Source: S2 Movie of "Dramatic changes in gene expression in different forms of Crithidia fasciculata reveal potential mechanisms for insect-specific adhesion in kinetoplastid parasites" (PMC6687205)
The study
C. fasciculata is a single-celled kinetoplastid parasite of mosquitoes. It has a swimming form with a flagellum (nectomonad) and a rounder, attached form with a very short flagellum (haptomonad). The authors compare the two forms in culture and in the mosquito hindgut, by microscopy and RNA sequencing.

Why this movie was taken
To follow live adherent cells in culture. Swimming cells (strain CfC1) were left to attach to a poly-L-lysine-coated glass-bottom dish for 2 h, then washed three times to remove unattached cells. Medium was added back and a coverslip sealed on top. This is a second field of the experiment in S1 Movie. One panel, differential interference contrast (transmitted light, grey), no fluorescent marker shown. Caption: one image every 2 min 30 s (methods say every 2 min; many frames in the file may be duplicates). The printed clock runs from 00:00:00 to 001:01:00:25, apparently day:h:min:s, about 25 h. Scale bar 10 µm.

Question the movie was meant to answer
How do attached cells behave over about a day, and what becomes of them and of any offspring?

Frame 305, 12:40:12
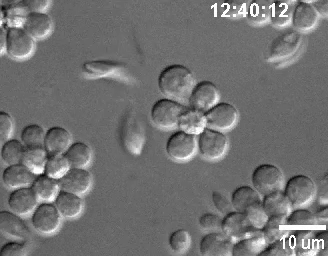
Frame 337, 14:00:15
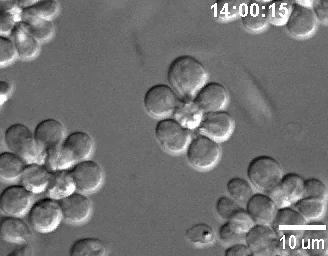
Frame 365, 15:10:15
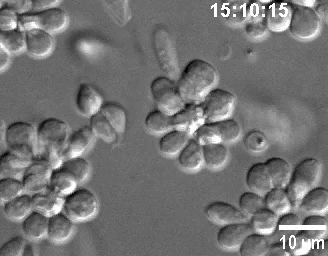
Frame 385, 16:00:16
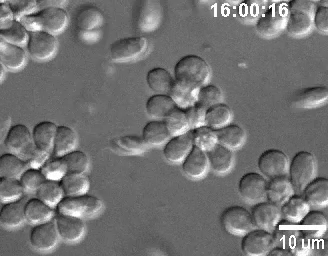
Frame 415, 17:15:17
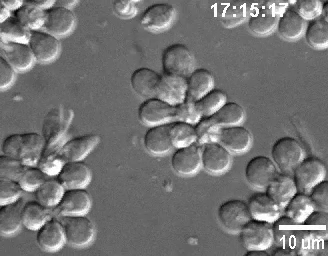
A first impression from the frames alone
Attached cells that move but stay give birth to two leaving daughters. Frames: three attached cells rocked or lengthened without leaving (from about 10 h 20 min, 16 h and 17 h 15 min). Each became rounder or smoother and cleaved (about 12 h 25 min, 17 h 30 min, 18 h 50 min). Both daughters of each were out of place within about 20-60 min. Inference: the swimmer programme may start in the mother, pause for cytokinesis, and be completed by both offspring, so a fate state would pass through division. Three cases picked afterwards from a crowded field are suggestive only. An earlier rocking cell at about 5 h 10-40 min has not been followed to its daughters and should be added.

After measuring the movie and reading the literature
Rocking attached cells can divide before daughters leave
Three anchored parasites rocked or stretched as if about to swim off, then rounded up, divided in place and lost both daughters within about an hour, but among six other moving mothers none firmly repeated that pattern, so the movement does not by itself predict the daughters' fate.

The test that would settle this, blind scoring of every mother and both of its daughters, was not run: late clones are too crowded and several parentages are ambiguous. What follows is a small set of hand-followed cells.

Attached Crithidia can divide into two cells that stay or two that swim off; the source paper says so and places the change into swimmers after division. The reader picked three mothers that already moved before dividing. All three are real: each swings or lengthens, becomes round, cleaves, and loses both daughters within about 20-65 min.

They do not make a rule. Of six other moving or tilting mothers in S1 and S2, none firmly lost both daughters promptly; one may have. The early cell the reader asked to be followed rocked for over three hours and gave two daughters that both stayed about three and a half hours. Others gave one leaver and one stayer, and in S1 a stayer remained elongated for hours before going. Two round S2 mothers, still by eye, also produced leavers. In S2 the six movers shifted more per step than 13 still mothers, 3.6-4.3 against 1.3-2.9 px, but groups were chosen by eye, correlation did not separate them, S1 tilting mothers scored near still, and S3 mothers that looked quiet overlapped movers. No rate can be drawn.

Ancestry offers a partial account. Two of nine movers were seen to be the sister of a cell that swam away, one probably was, and three were not, since their sisters appear to have stayed. Case 3 is clearest: its elongated sister left, and it rounded and divided about 75 min later. So a cell that starts to leave can be overtaken by its next division while anchored, and both daughters may then go. That is inference from shape and position; flagella and adhesion plaques are unresolved. Loose anchoring at an exposed rim, shared by daughters because they sit in the same place, is a live rival; five of the six S2 movers come from one corner.

Fig 3B marks a pointed, elongated cell as dividing before its daughters leave, and S3 shows it, without comment in the passages read. The 2024 follow-up repeats the two-or-two rule; Leishmania work leaves daughter fates open; bacterial lineages show similar ideas. What is added is modest: in these few cells a mother can move before a surface division, and sisters need not leave together or share a fate. Blind rim-cell lineages with a flagellar marker at 10-30 s intervals would decide it.

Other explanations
R1. Reader's version: swimmer programme starts in the mother, pauses, is completed by both daughters. For: 3/3 of the reader's cases, M4 possibly. Against: 0 firm of 6 other movers; M5 gave none; M0, M7 gave mixed fates; two round S2 mothers also gave leavers. About 0.2.
R2. Weak anchoring at the exposed rim: loosely held cells rock, and their daughters inherit the same exposed place and fall away. For: all movers are rim cells and M0, M1, M2, M4, M5 share one corner of one group, so they are not independent; M4's rocking follows M5's. Against: axial elongation and rounding before cleavage. Not excluded. About 0.25.
R3. Chance: leaving and rocking are both common at the rim, and three cases were picked after the outcome. For: the other-mover count. Against: no firm rate for true still mothers. About 0.1, including tracking error, which is small for M1-M2 and larger for M3, M4.

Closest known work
Nearest: PMC6687205 itself (opened): paired leaving or paired staying from the same movies. Left as new: an attached mother moving before the division, and mixed or unequal sister departure, in a few cells.
PMC11520290 (passages opened): same species; repeats the two-attached-or-two-swimmers rule; division before full flagellar retraction is rare in newly attaching cells. Concerns entry to attachment, not exit across a division.
PMC10195081 (passages opened): Leishmania haptomonads; daughter fates undetermined; models for return to swimming; no live lineages of this kind found in passages read.
PMC7042694 (passages opened): Pseudomonas family trees; motility activity and detachment followed across divisions. Same kind of idea, different organism.
PMC9229786 (passages opened): C. acanthocephali haptomonads, fixed tissue.
PMC5957336: search opening only.

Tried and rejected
Patch correlation as an unbiased motion score: failed to separate classes and lost M1; S3 'quiet' mothers overlapped movers by step. Fisher tests (5/6 vs 0/13, p=0.0005; 5/6 vs 3/16, p=0.011; both-leave 4/6 vs 3/16, p=0.05; without the reader's cases 2/3 vs 3/16, p=0.15) are withdrawn as evidence: outcome-picked mothers, M4 counted as certain, S3 controls invalid, and two S2 round mothers with leaving daughters missing. The idea that moving mothers are generally left-behind sisters was dropped as a rule: 2 of 9 seen, 3 against. Blind tracking of all cells not run. Flagella cannot be scored.

